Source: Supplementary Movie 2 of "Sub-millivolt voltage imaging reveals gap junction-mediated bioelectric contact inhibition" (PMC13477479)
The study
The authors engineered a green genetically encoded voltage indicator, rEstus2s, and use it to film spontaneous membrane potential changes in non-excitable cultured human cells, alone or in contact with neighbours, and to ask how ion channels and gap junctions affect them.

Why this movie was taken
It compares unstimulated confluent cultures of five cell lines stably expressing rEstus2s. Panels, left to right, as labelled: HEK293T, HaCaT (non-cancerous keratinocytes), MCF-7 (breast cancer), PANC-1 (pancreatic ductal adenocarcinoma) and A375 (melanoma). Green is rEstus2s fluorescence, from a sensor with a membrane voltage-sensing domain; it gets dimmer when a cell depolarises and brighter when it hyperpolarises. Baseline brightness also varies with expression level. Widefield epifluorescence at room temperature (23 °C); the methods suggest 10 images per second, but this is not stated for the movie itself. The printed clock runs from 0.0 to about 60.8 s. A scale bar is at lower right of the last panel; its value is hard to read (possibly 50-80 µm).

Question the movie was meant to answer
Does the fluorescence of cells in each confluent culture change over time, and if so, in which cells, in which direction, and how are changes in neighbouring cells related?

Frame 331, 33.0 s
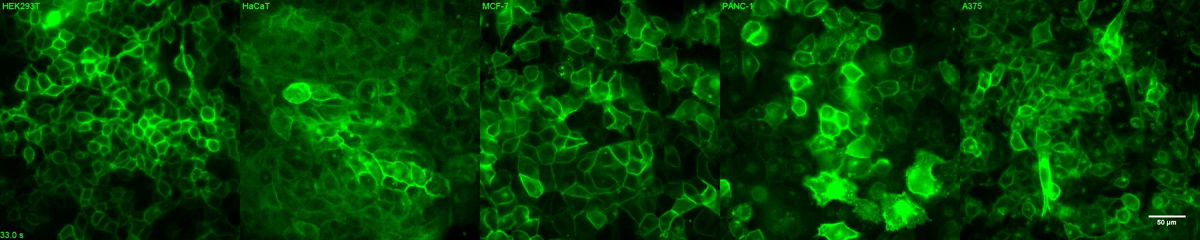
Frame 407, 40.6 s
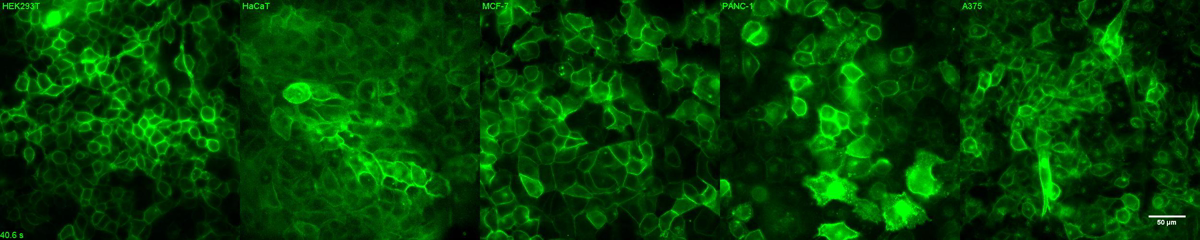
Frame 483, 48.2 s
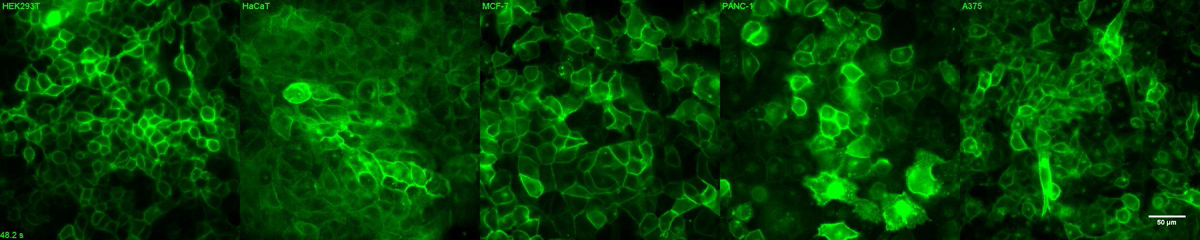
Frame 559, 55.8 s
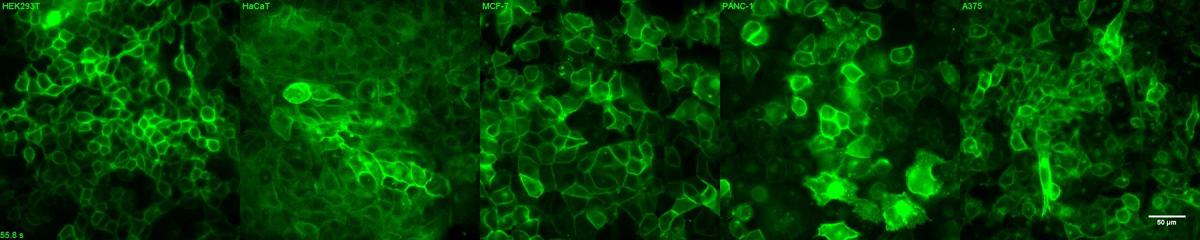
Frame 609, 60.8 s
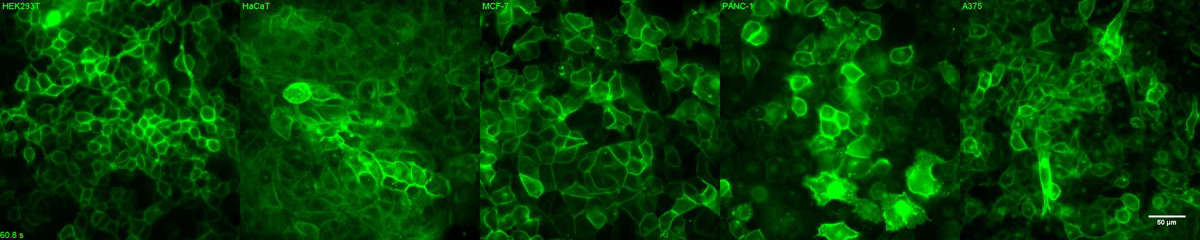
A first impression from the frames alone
One melanoma cell passes from brief hyperpolarisations to a plateau of about ten seconds and back to flickering. Seen: brief brightenings occur at about 29-30, 33.4, 34.6, 39 and 41 s. A rise from about 42 s then reaches some 65% above the 40 s level and lasts until about 53 s, followed by a fall near 54.8 s, another rise to about 58.5 s and a fade. Shape and position hold. Inference: brief events leading to a self-limited plateau resemble burst-like dynamics with a slow variable, perhaps accumulating Ca2+ holding K+ channels open, or a leak that shuts and reopens. The change is the largest relative change reported in the movie and is confined to one cell.

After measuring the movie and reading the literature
One melanoma cell switches voltage alone among neighbours
In a quiet sheet of melanoma cells, one cell at the picture edge repeatedly brightens, meaning it becomes more negative inside, in short events and once for about ten seconds, while none of the other regions measured follows it.

This is one cell and one sequence, and no test of cause was possible: no blocker, Ca2+ signal or patch recording exists for it.

The cell lies across the right edge of the A375 panel. After a dim stretch of about 25 seconds it brightens briefly at 29, 33-36 and 39 s. From 40.6 s it stays raised, exceeding 1.5 times its baseline for 9.8 s without a break. It drops near 54.8 s, dips for one sample at 56.2 s, rises again and fades. With rEstus2s, brighter means hyperpolarised. Plateau over trough is 1.71 raw, about 2.3 after background subtraction. Body and process change together (r = 0.996), the field does not move, and the fastest jumps are confined to this cell. None of 93 other A375 regions follows it, and none varies by more than 7%, against 54% here. The observation stands.

The first reader missed that the cell starts bright and loses 37% of its signal in about five seconds, while the panel loses about 7% and no other A375 region exceeds the panel by more than 2.5%. Either an earlier bright episode was ending or light depolarised this cell. The order "brief events, then plateau" is thus not a clear build-up, and the cell is still raised when the film ends.

The companion movie offers a likeness, not proof. HEK293T cells without connexins 43 and 45 but with added KCa3.1 show plateaus of at least 5 s in 12 of 185 regions, at 8 separate sites; none appear with no added channel, restored Cx43, or ANO1. The paper's Fig. 3f shows a short and a several-second event in one such channel-expressing cell, without an obvious whole-cell Ca2+ rise. A375 has the highest KCa3.1 mRNA of the five lines. Intermittent K+ channel opening in a poorly coupled cell is my first choice, at about even odds. Against it: the A375 plateau is larger, creeps and flickers; no KCa3.1 region falls steeply at light onset; and the other A375 regions stay quiet. A depolarising leak that closes and reopens remains open. The slow-variable idea found no support: brief events before ten KCa3.1 plateaus were no more frequent than background at three thresholds.

The paper describes confluent A375 as coupled and quiet, and its 50 plotted traces stay within about 7% of the mean. Hyperpolarising "blinking" and "waving" in a minority of breast cancer cells is published. What is left is a single exception: a new case of a known kind. Longer A375 films with Senicapoc, a Ca2+ indicator and delayed light onset would decide.

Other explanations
1. Closing and reopening of a depolarising leak (about 25-30%). For: one-sample downward jumps at 30.2 and 56.2 s look like brief depolarising openings. Against: the leak would have to be open by default for the long dim period. Not separable without blockers or conductance.
2. Two-state (bistable) membrane voltage, for example with inward rectifier channels (about 10% as the main cause; may combine with K+ opening). For: a narrow dim state. Against: bright values are broadly spread with no second sharp peak.
3. Response to light (initial fall about 30%; late plateau about 10%). Photoswitching alone is unlikely because the panel falls only about 7% and no other A375 region shows the fall. Light-evoked depolarisation of this one cell, or the tail of an earlier bright episode, both fit.
4. Focus, movement, debris, intracellular signal or display artefact (under 5%): checks.
5. Unhealthy or unusual cell at the edge (about 15%, compatible with 1-3): the cell is cut off and cannot be assessed.

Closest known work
Nearest: PMC9652252 (opened): a minority of MDA-MB-231 breast cancer cells in culture show transient hyperpolarisations, classed as blinking and waving, reduced by apamin, iberiotoxin and TTX; it links these to square pulses of up to 7 s in electrode recordings by others. Same kind of behaviour; cell type and sensor differ.
PMC13477479 (source, opened): KCa3.1 events including a several-second one (Fig. 3f), and mixed events in single A375 cells; does not describe a large ten-second event in a confluent A375 cell.
PMC11132041 (opened): fluctuations of 4.6-6.9% in A375, correlated within clusters; differs in small size and coupling.
PMC4608135 (opened): models of bistable resting potential; no such recording.
PMC12629209 (search result only): oscillating hyperpolarisation in zebrafish neutrophils.
Left as new: one instance of a large, ten-second, single-cell hyperpolarisation inside a confluent A375 culture.

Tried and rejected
Drift, focus, saturation, lamp or codec flicker, bleaching and neighbour spill for the main events: rejected. A claim that A375 monolayers in general contain such cells: dropped (1 cell; 0 of 93 other regions). Brief events as predictors of plateaus: no relation at three thresholds. Proof that the surrounding cells are coupled to each other: not obtained; their pairwise correlation after removing the common signal is about zero (median -0.01), and removing that signal would itself hide coupling, so the coupling of the sheet rests on the paper. Uniqueness in the movie: largest relative change among cell-shaped regions, but MCF-7 cells at about (42,46) and (8,197) show a rise lasting about 38 s and a 3 s event, and Panc-1 near (182,53) a slow rise. HaCaT peaks were a small bright speck (219,15) and blur from the adjoining panel (239,195). Other A375 blobs in a check are smooth decays. The second A375 region in a check is the process of the same cell. One segmentation failed on a software argument and was rerun.

